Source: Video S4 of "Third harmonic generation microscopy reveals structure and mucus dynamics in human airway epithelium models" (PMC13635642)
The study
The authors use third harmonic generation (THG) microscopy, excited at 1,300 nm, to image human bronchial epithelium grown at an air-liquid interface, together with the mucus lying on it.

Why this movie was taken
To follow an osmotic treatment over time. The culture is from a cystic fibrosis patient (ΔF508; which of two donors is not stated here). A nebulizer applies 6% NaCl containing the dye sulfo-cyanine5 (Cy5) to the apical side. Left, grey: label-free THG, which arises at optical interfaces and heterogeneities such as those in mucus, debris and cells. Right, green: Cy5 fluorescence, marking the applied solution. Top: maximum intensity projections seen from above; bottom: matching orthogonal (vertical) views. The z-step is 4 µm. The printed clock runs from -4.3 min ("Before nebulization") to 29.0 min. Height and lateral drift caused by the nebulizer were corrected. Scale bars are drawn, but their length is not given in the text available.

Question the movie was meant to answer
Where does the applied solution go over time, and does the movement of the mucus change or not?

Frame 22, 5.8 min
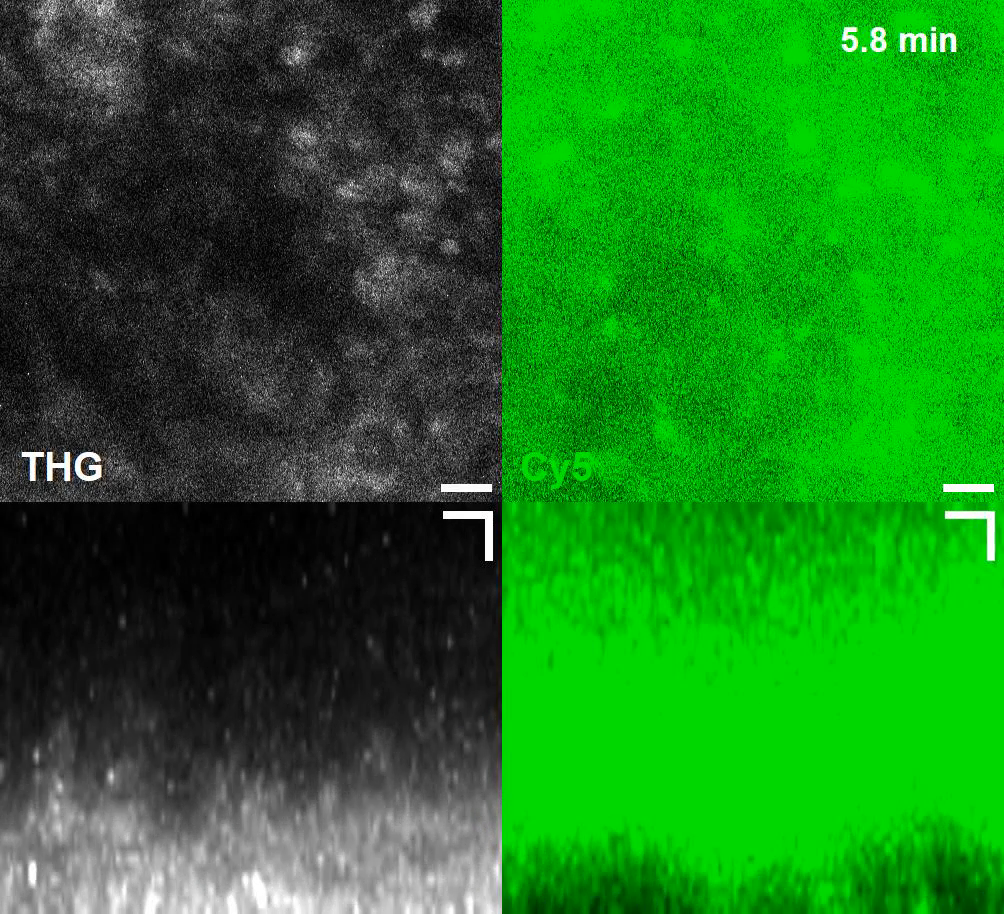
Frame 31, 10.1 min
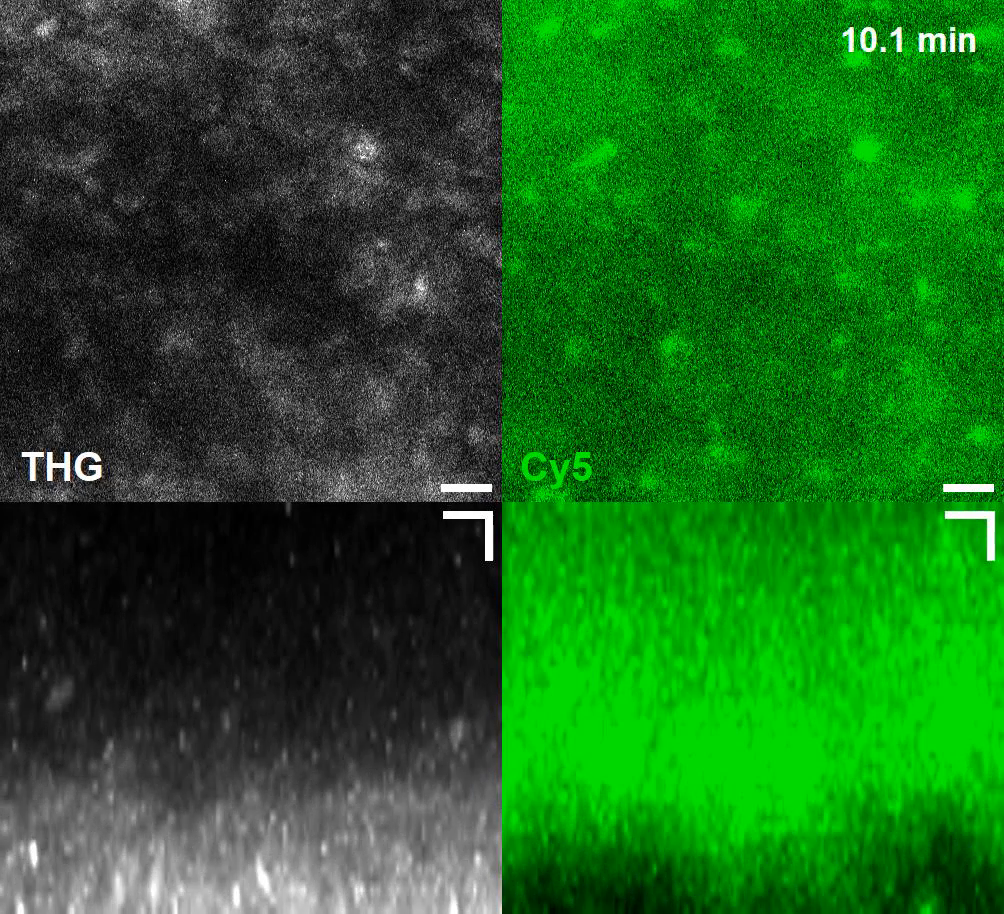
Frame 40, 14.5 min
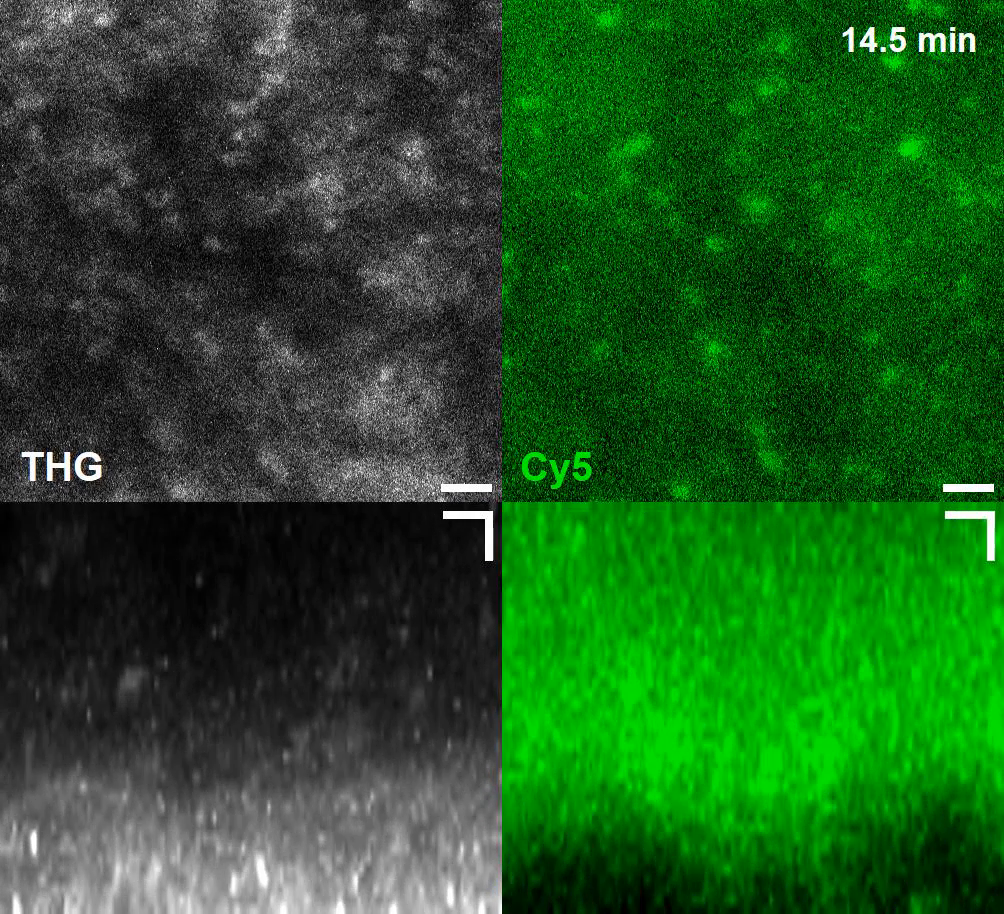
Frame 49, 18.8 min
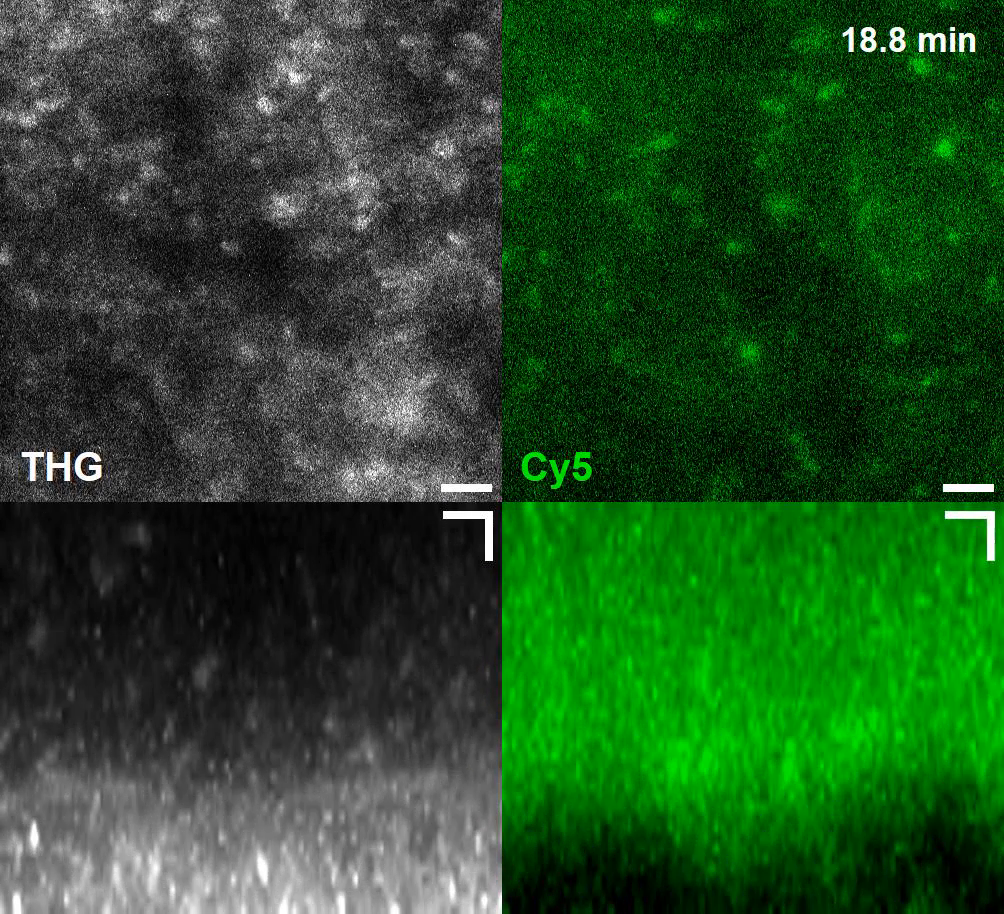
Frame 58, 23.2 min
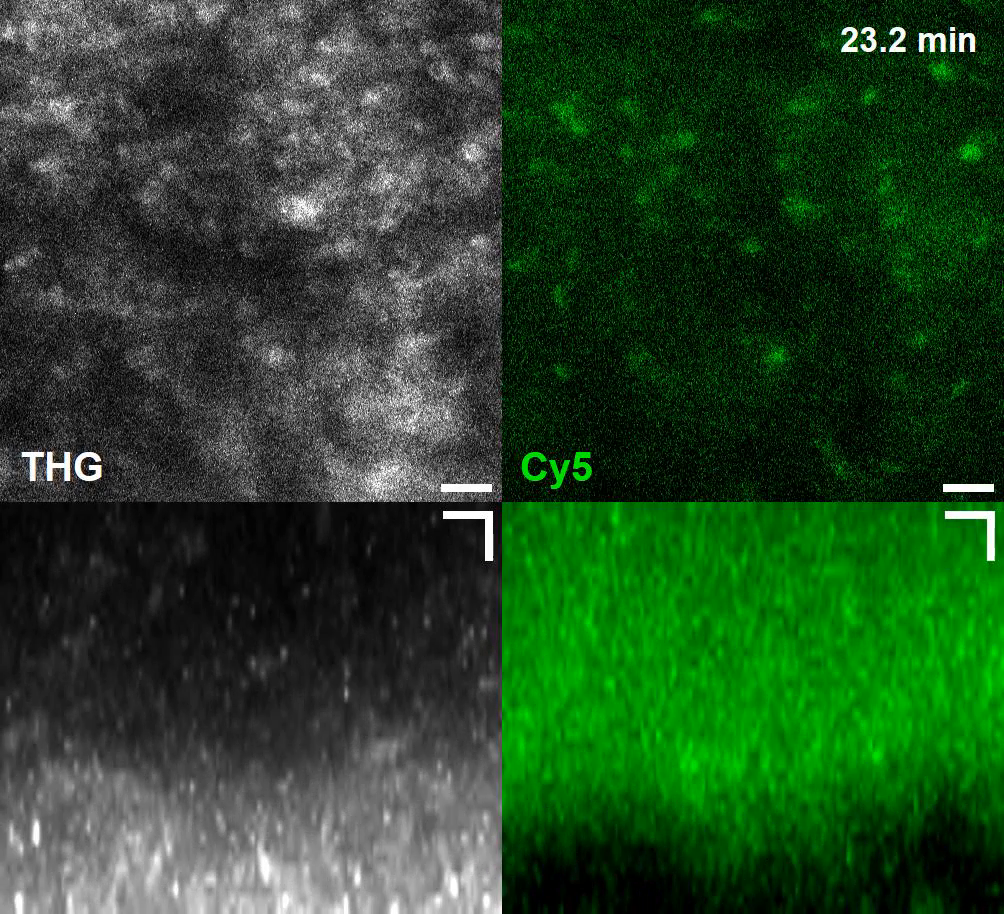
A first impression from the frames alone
The mucus path bends: tracers first move obliquely, then turn onto a nearly straight course. Seen: between about 3 and 7 min, several THG bodies advance with a clear sideways component, roughly one part sideways for two parts or less forward. After about 8 min the same body continues almost straight, and the late clump keeps nearly that straight heading. My notes said the mucus always moves the same way, which holds only for the component visible in the vertical view. Inference: early transport could follow liquid spreading from the aerosol, and later creep a different driver such as locally aligned cilia. A change of direction could separate two drivers better than a change of speed. Caveat: the vertical view checks base stability along one axis only, so uncorrected sample drift along the other axis could produce part of the bend. In a rough by-eye comparison, a slower patch seems to show a smaller sideways shift than a faster body over the same interval, which argues mildly against rigid drift.

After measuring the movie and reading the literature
Mucus path bend is probably sample drift
In one movie of a cystic fibrosis airway culture sprayed with salt mist, the mucus seems to turn from an oblique to a straight path, but the sideways part does not grow with local mucus speed and occurs while the sample is still settling, so leftover sample drift is the likelier cause, although the movie shows no fixed structure that could prove it.

The test that would settle this cannot be run. The top view holds mucus only and the vertical view shows one sideways axis, so no anchored structure can be followed along the direction of the bend. What follows favours drift without proving it.

The first reader saw mucus bodies travel obliquely after hypertonic saline, then run straight, and suggested two successive drivers. The bend is in the pixels. The sideways step is 2.3-3.8 pixels per frame at frames 15-20, fades over frames 21-28, then is zero. Three of three usable early tracks turn from 35-45 degrees to near zero.

The sample was moving too. The epithelium should be still, yet it slips backwards about 1.7 pixels per frame at steps 15-20 and leaps 8.3 pixels between frames 20 and 21. In that leap 12 of 12 mucus patches jump sideways, although the clock is regular. The authors state that they corrected xy and z drift; the correction is incomplete here.

A turning stream that is held at the epithelium should carry fast regions further sideways than slow ones; drift moves all alike. Across 12 separate patches speed varies from 3.5 to 8.0 pixels per frame, but the extra sideways step is 3.1 with spread 0.55. A constant predicts left-out patches better than a share of speed, in both periods tested.

Several results pull the other way. Only 6 of 12 patches in the first period, and 9 of 12 in the second, lie individually nearer the constant. At steps 22-25 the epithelium is almost still along the other axis while sideways motion persists, and its height keeps changing after the sideways motion stops. A correlation between epithelial blurring and sideways speed vanished once time was removed, so I dropped it. Plain bootstrap intervals are wide and most control flows lacked power. A slide of the entire layer as a plug also gives uniform motion and is not excluded.

Seen: the bend, the failed correction along x, and sideways motion that does not scale with speed. Untested: drift along y, and any driver, cilia or liquid.

None of the four other movies opened is a nebulization, so repetition is untestable. The paper's stills skip the bend, and passages read do not discuss heading. The nearest opened work shows cilia turning with flow over 24 hours, far slower than this.

Conclusion, for this movie only: residual sample drift about 70%, drift with a small real spread about 15%, a true turn about 13%. Headings before about 8 minutes need the raw stack.

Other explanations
(a) True turn of the mucus: about 13%. A heading change with speed falling to zero at the epithelium predicts dy proportional to speed, which is disfavoured; a slide of the whole layer as a plug gives uniform dy and is not excluded by any test here. The still base in x at steps 22-25 favours this rival somewhat. (b) Drift plus a small real spread of headings: about 15%; at f25-29 dy runs from -1.9 top left to +1.3 at right. (c) Tracking noise or swapped bodies: rejected, 3 of 3 bodies and both channels agree. (d) Missing frame at 20-21: rejected, the clock is regular and the epithelium jumps. (e) Cilia turning within minutes: unlikely; published turning is at most 35-40 deg in 24 h. (f) Remaining about 2%: other.

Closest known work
Nearest: PMC7242329 (opened by passages): human bronchial cultures where ciliary beat turns toward mucus flow by at most 35-40 deg in 24 h; same theme, but hours, cilia not mucus heading, no saline. PMC13635642 (source, opened): same movie, drift corrected, no heading analysis; reports disordered motion 2 h after bead application. PMC10258716 (opened): nebulised 7% saline speeds sheep tracheal mucus while beat frequency falls; speed, not heading, in passages read. Listed, not opened: PMC7966670, PMC5799192. Left as new: only an unproven possibility that the whole layer slid sideways for about 5 min; no new biology is shown.

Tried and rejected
Deep-base decorrelation as a y-drift meter: withdrawn, the relation is a shared time trend (partial +0.25), with saturation, z shift and the wide y band as confounds. Overlapping-patch slope test (slope 0.06, CI -0.21 to 0.38): its CI is too narrow, so replaced by non-overlapping patches. Controls on rotated late flow and S1: 1 of 6 recovered the imposed heading (0.65 against 0.59, CI 0.1 to 2.1); the rest were mostly too noisy. Matching vertical to top view: no clear match. Padding rows: only at frame 14. Upper vertical-view speeds: correlations too low.

